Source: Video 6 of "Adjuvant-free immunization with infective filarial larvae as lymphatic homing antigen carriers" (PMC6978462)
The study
The authors chemically attach fluorescent dyes or a foreign protein, chicken ovalbumin (OVA), to live infective third-stage (L3) larvae of the parasitic nematode Litomosoides sigmodontis. They examine the labelled larvae in culture and in mouse skin, and test what immune response OVA-carrying larvae produce in mice.

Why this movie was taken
It belongs to the comparison of methods for coupling OVA to live larvae. Here larval proteins were modified with the aromatic aldehyde S-4FB, and OVA carrying a far-red 647 dye was modified with the aromatic hydrazine S-HyNic; the two were mixed for 1 h so that they could bond, then washed. The larvae are filmed in vitro, apparently by fluorescence stereomicroscopy. The signal, shown in green, should be the 647-labelled OVA (the display colour is not explained). Single panel, no clock; one snapshot every 0.5 s, 9 frames, so about 4 s in all. Scale bar 250 µm.

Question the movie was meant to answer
After this coupling, how is the OVA signal distributed on and between larvae, and what is the movement of each larva?

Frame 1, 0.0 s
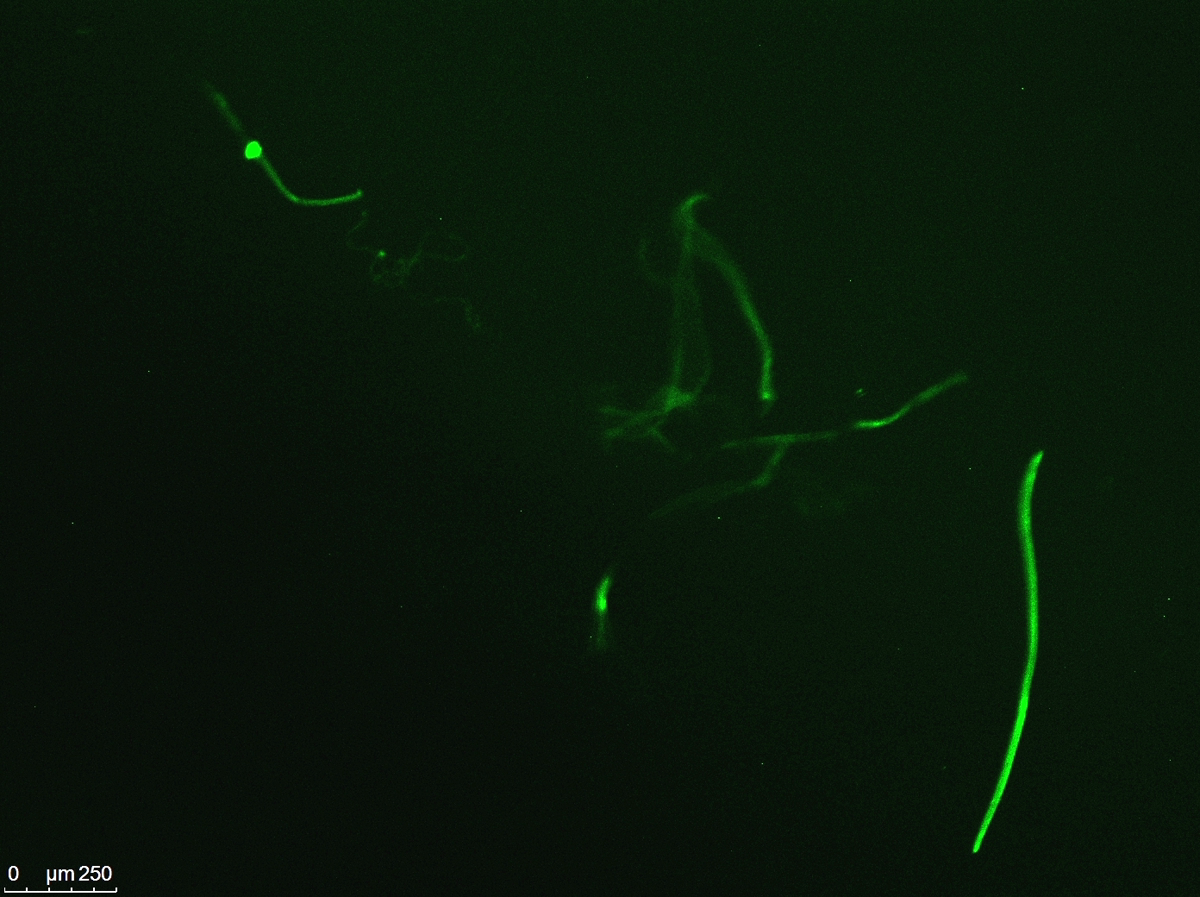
Infective L3 larvae of *Litomosoides sigmodontis* are being tested as living carriers of a foreign protein. Each larva is wrapped in a collagen-rich cuticle with a thin surface coat, whose exposed protein amines are the likely sites where S-4FB installs aldehydes; HyNic-OVA then bonds to these as a stable hydrazone. Beneath the cuticle, longitudinal muscles pull against the pressurised body cavity, so alternating contractions bend the worm. The chemistry must therefore load antigen without stiffening the cuticle or poisoning nerve and muscle.

The OVA loading is already uneven between larvae. One larva carries strong label along its whole length of roughly 0.9 mm, somewhat longer than the 750–800 µm given for L3 elsewhere (PMC5438187), with brighter and dimmer stretches. Several others in the central group are faint or only partly visible, though larvae lying out of focus or moving during exposure would also look weaker. One dim larva bears an intense, compact deposit about 40 µm across, much wider than its roughly 10 µm body: possibly aggregated OVA, material stuck to the cuticle, or a tightly coiled stretch of body with overlapping label. Faint, tangled threads near it are thinner than a larva and may be shed surface material or labelled fibres.

The brightest larva is gently curved, but one posture cannot show whether it is motile.

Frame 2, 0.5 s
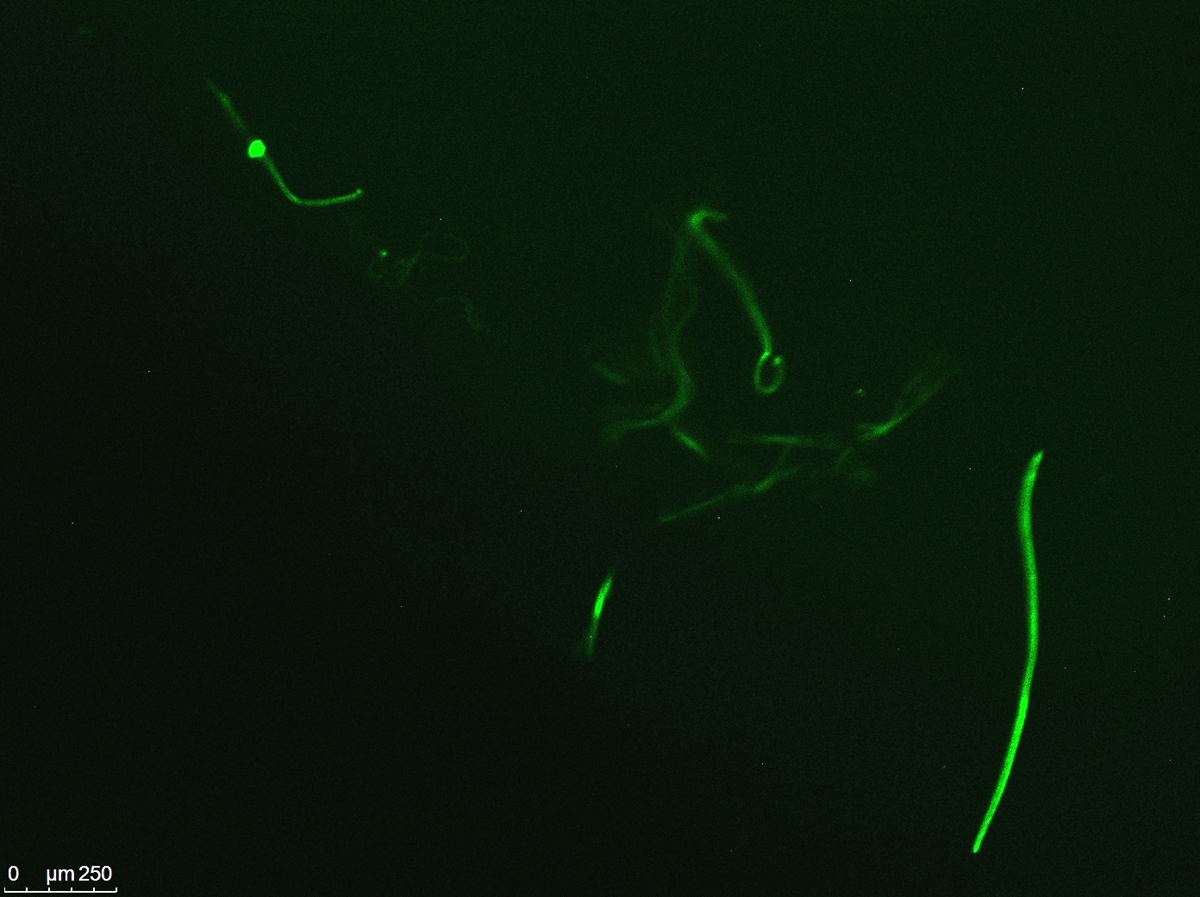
The dimmer larvae in the central group are alive and bending hard, so at least these animals keep working nerve and muscle after coupling. One holds its free end in a nearly closed loop roughly 55 by 70 µm, where half a second ago the same stretch looked short and bright, so it has either curled now or swung an existing fold into view; the adjoining body barely shifts. This fits strong local contraction of longitudinal muscle along one side with relaxation opposite, and it shows that the OVA-bearing cuticle still folds tightly. Its neighbours also change posture, and the short, brightly labelled segment below them tilts.

Fanned, doubled outlines at several bodies indicate movement during the exposure, which spreads the signal; part of the faintness of these larvae is therefore probably motion blur rather than low OVA loading.

The most strongly labelled larva holds exactly the same curve, and the larva with the deposit barely shifts. Heavy coupling may have impaired the bright one, but half a second cannot separate paralysis or death from a pause.

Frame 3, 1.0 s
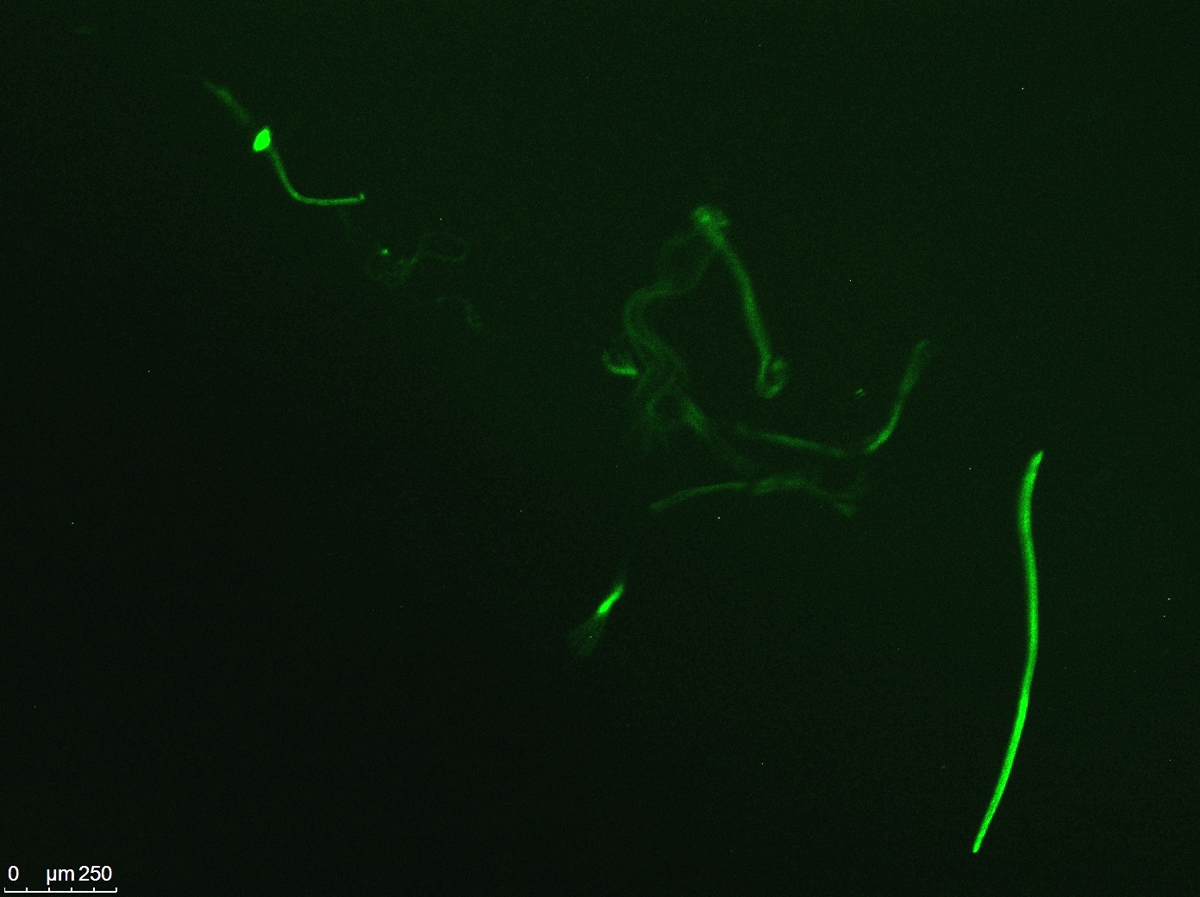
The dimly labelled larvae keep thrashing, and their bending now takes opposite directions along one body. A faint larva in the central group goes from a shallow curve to an S-shape, which implies longitudinal muscle contracting on one side at one level and on the opposite side at another, as in nematode undulation generally. Its neighbour stays curled at one end while its other end bunches up, so both ends are probably active. The bent larva beside the group flexes steeply too.

The larva with the compact deposit is now moving: the deposit travels about 25 µm with the body and is smeared along that path, and the far end blurs, so the deposit is attached. The short, bright segment tilts further and its dim end sweeps out a fan. A barely visible strip links its other end to the arched dim larva, so the two are probably one animal with an intensely labelled end, which would make OVA loading patchy along a motile larva.

Most of the tangled threads hold their layout, but the free strand beside the deposit-bearing larva has swung over the last second. Fluid stirred by that larva could move it passively. The brightest larva remains motionless after 1 s, strengthening but not proving the case for impairment.

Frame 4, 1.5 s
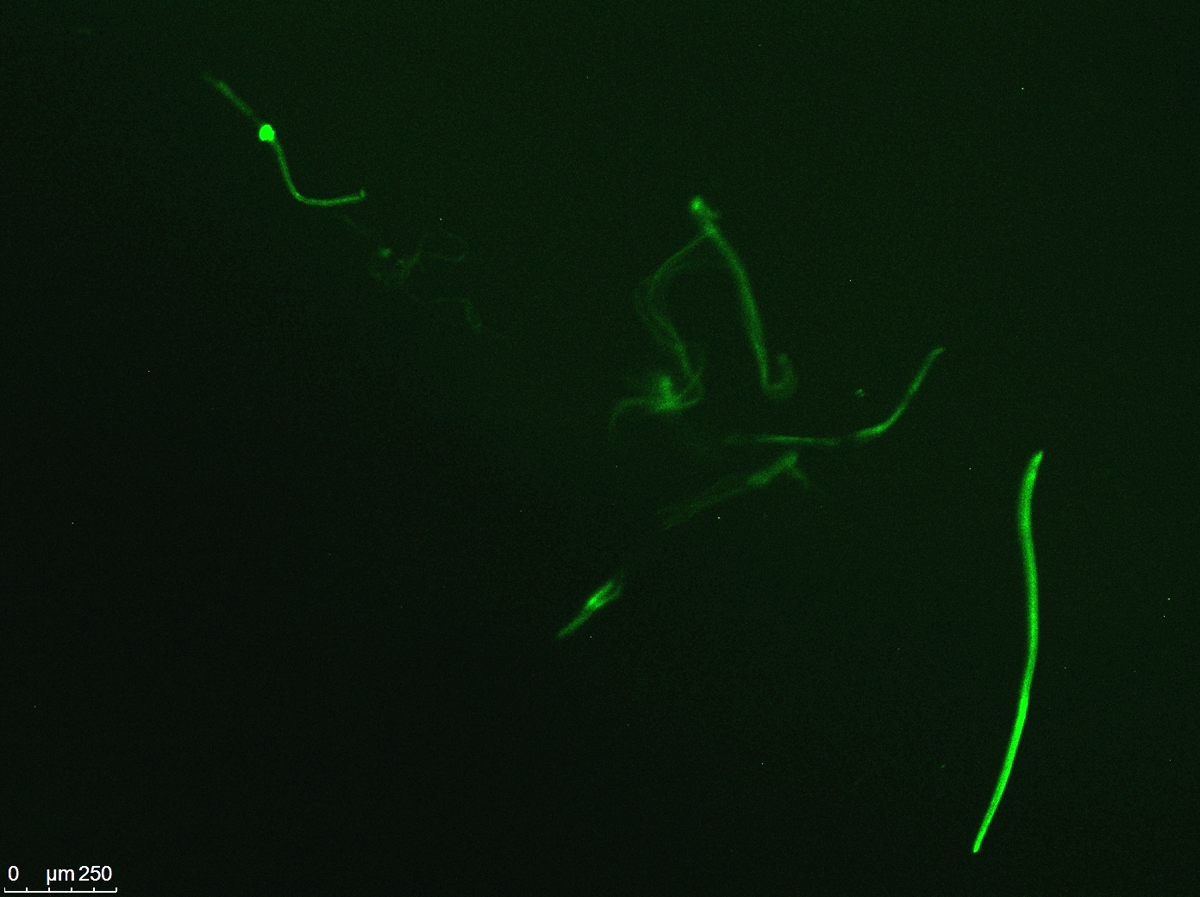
The thrashing larvae are now releasing bends as well as making them, so their muscle is cycling between contraction and relaxation. The curled larva opens its tight loop into a hook while its mid-body stays almost straight, probably as the muscle inside the bend relaxes and body pressure, cuticle recoil or opposing muscle straightens it. Its S-shaped neighbour gathers its lower end into a compact fold, and the larva below changes from a shallow arch to a sharp kink near one end.

Motion strongly affects apparent OVA loading: the short bright segment doubles and dims as it moves, while its formerly fanned end sharpens into a slender tip. By contrast, a dark gap in the bent line beside the group travels roughly 35 µm with its flanking segments as the bend relaxes. If these are one larva, that gap could be poorly coupled cuticle, although a stretch out of focus would look similar.

The larva with the deposit shifts slightly again. The brightest larva still holds its posture at 1.5 s.

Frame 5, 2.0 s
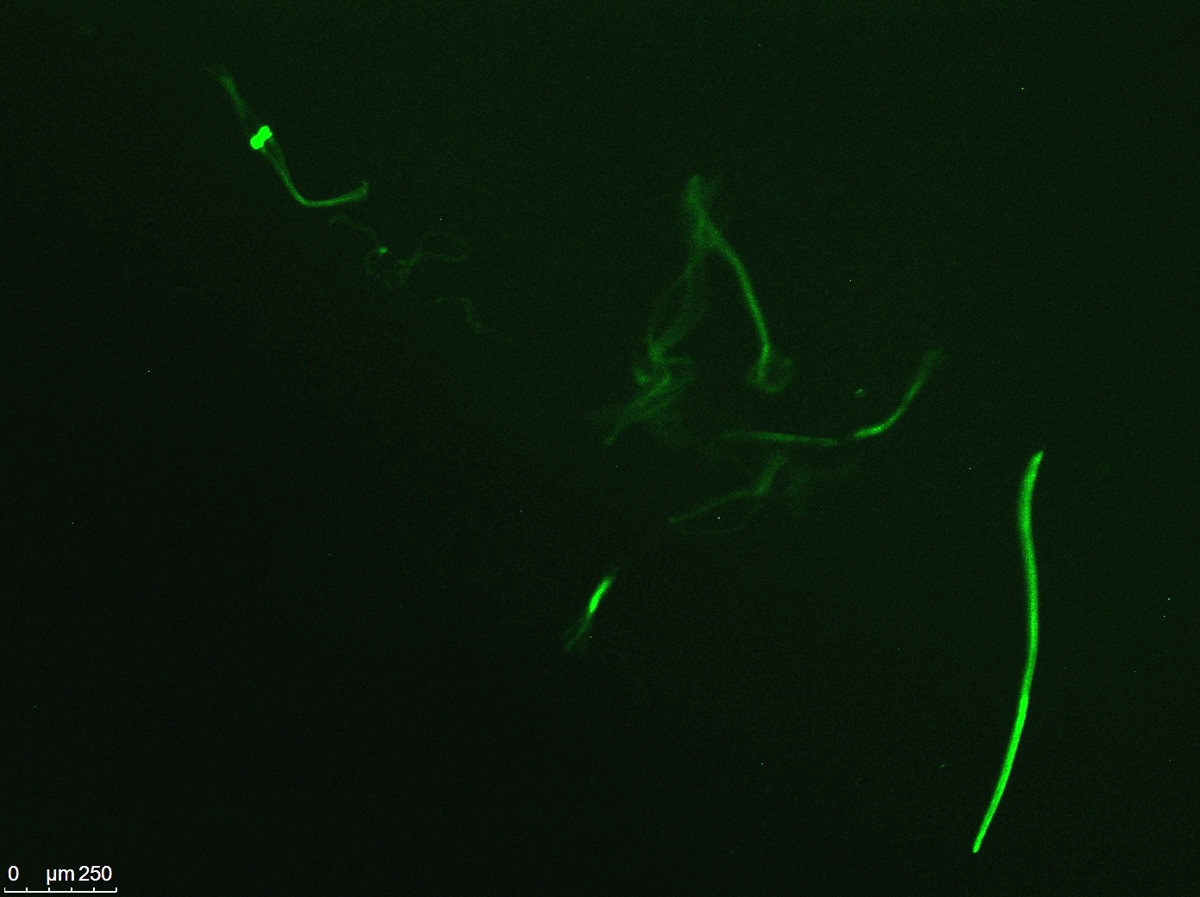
The larva with the compact deposit is clearly motile: its stretch between deposit and bend splits into two diverging outlines while the bend stays nearly fixed, so the body swung about that point within one exposure, and its far tip also fans out. The deposit doubles into a dumbbell with lobes about 25 µm apart, in step with the body, supporting firm attachment. Both lobes still saturate although they share one exposure, so the deposit is far brighter than the body carrying it.

The curled larva keeps its end hooked, but the hook smears into a broad ring with its tip still about 50 µm from the body, so this end is moving without clearly closing again. Its neighbour's compact fold spreads into overlapping outlines, and the short segment now sweeps its lower end while its upper end sharpens.

The tangled part of the threads holds still, but the free strand beside the deposit-bearing larva has swung and bent over, its tip now about 75 µm from where it began. That is more than focus would give; fluid stirred by the larva's beating could do it. The brightest larva remains still.

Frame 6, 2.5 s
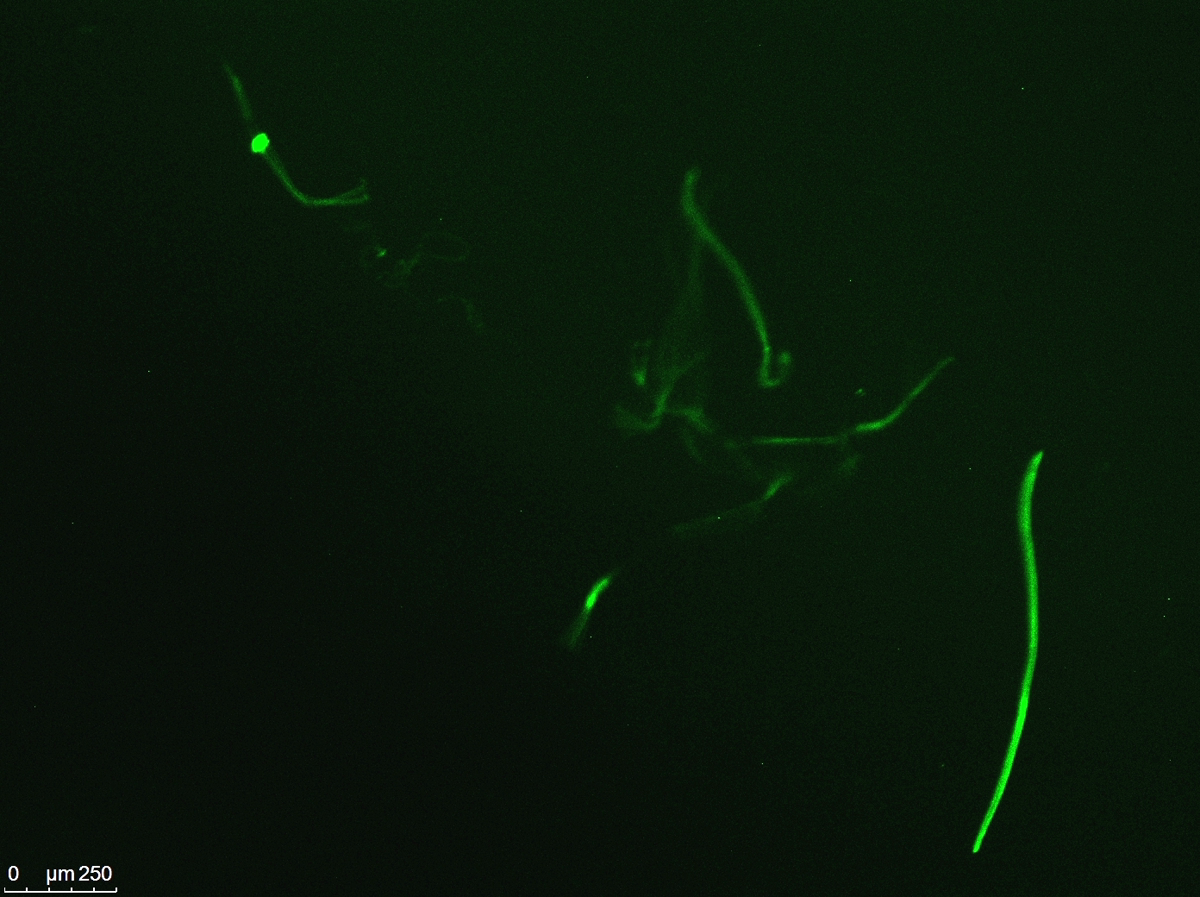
The moving larvae keep alternating fast and slow phases. The curled larva's end sharpens into a clean hook, its tip about 40 µm from the body, while its opposite end, blurred at 2.0 s, comes to rest as a smooth curve. This end has now stayed bent toward the same side since 0.5 s, so its longitudinal muscle is probably holding a bend and varying its tightness rather than beating fully open and shut. Its neighbour is still thrashing, its lower end spread into several faint arms, so its OVA loading cannot be judged here.

In the larva with the deposit, movement shifts along the body. The stretch beside the deposit is nearly a single outline again and the dumbbell has merged into one compact spot, confirming that the doubling was motion, while the far end now splits into two prongs.

The dark gap in the bent line is faintly bridged as the outer segment straightens. This weakens my suggestion of poorly coupled cuticle, but a faint strand from the larva below also reaches the gap, so a crossing body could supply the signal. The most heavily labelled larva remains motionless.

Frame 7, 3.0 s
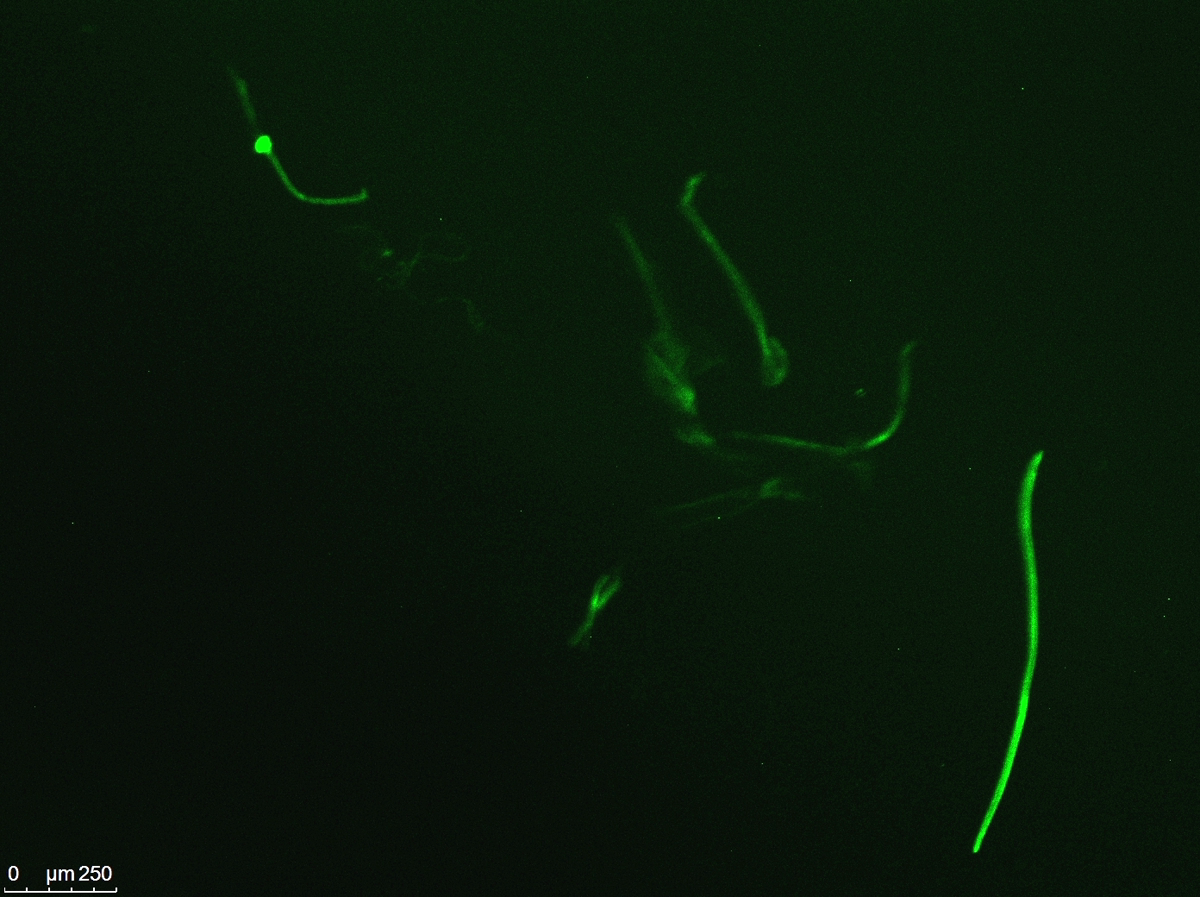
The larva whose end keeps curling now bends at both ends: its hook closes into a blurred loop, the first clear closure since 1.0 s, while the opposite end kinks sharply and the mid-body straightens. Longitudinal muscle is therefore probably under separate local control along the body. Half-second sampling is too coarse to give a beat rate.

The thrashing neighbour swings its upper end clear. Until now this body appeared to branch from the curled larva; its free tip now lies about 150 µm away as a straight, labelled stretch, so these are probably two crossing larvae, and blur had hidden OVA on this one. Its lower part still blurs.

The bent larva beside the group flexes from a shallow curve to nearly a right angle, swinging its tip roughly 100 µm. Label now bridges its dark gap, which argues further against uncoupled cuticle, although the end of the larva below lies close by and may contribute. The short segment's upper end now forks, and the two prongs of the deposit-bearing larva merge as that end slows. The brightest larva stays motionless at 3 s.

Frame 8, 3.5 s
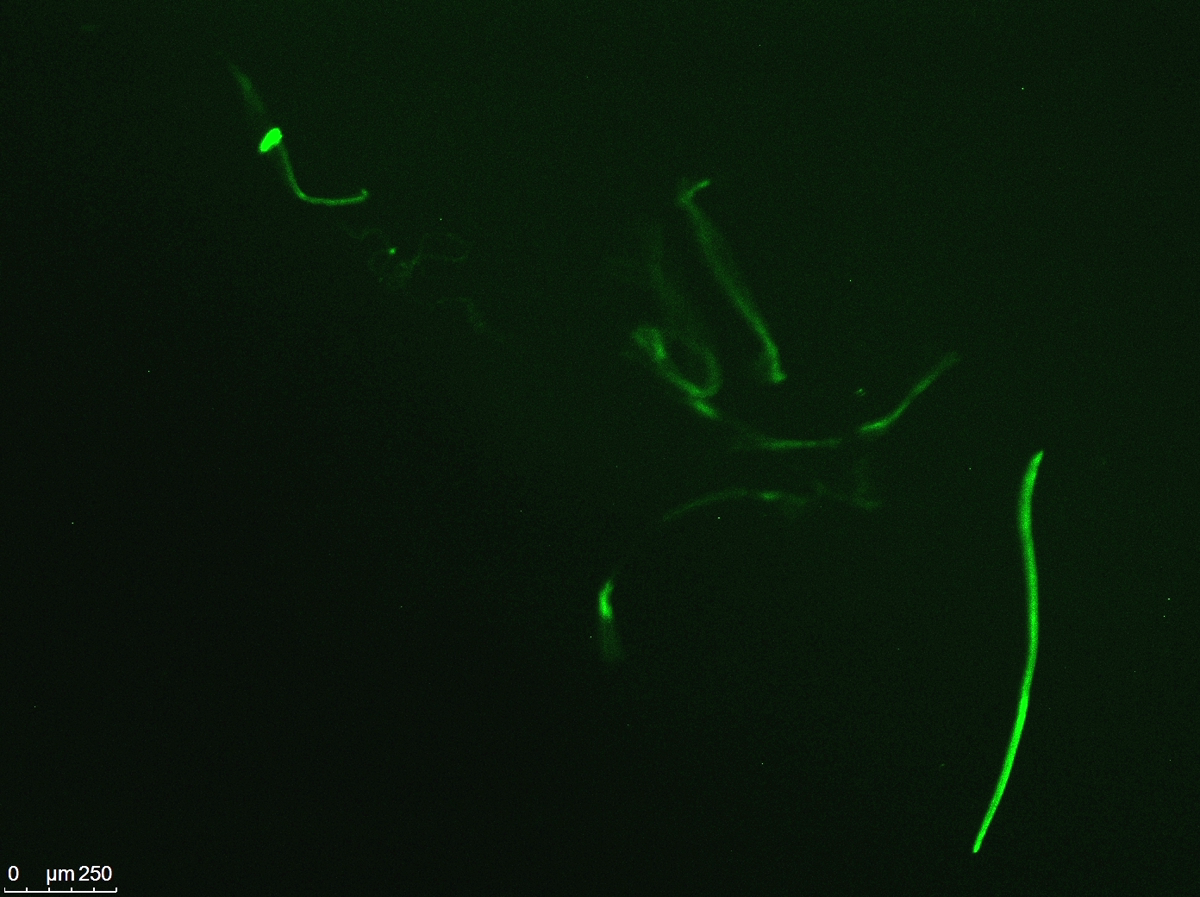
The mobile larvae keep cycling, and the thrashing neighbour now shows what its blur concealed: its lower body folds into an open hairpin roughly 130 µm across, while the upper stretch, straight at 3.0 s, smears as it swings. Fast and slow phases therefore trade places along one worm, as expected if local groups of longitudinal muscle contract at different times. The curled larva's loop is gone from its usual side, leaving a small kink, but the end has not simply straightened. Its visible body is about 75 µm shorter than at 2.5 s and a faint smear lies on the opposite side, so the tip is probably folded toward or away from the viewer, or sweeping across.

The bent larva straightens from its near right angle, its tip swinging back about 110 µm, and the dark gap returns. A gap in one larva's coupling should not fill and empty, so a stretch leaving focus or another larva crossing is more likely.

The short segment's fork closes while its other end fans out. The deposit moves about 20 µm with its larva and smears obliquely, still attached. The most heavily labelled larva remains motionless at 3.5 s.

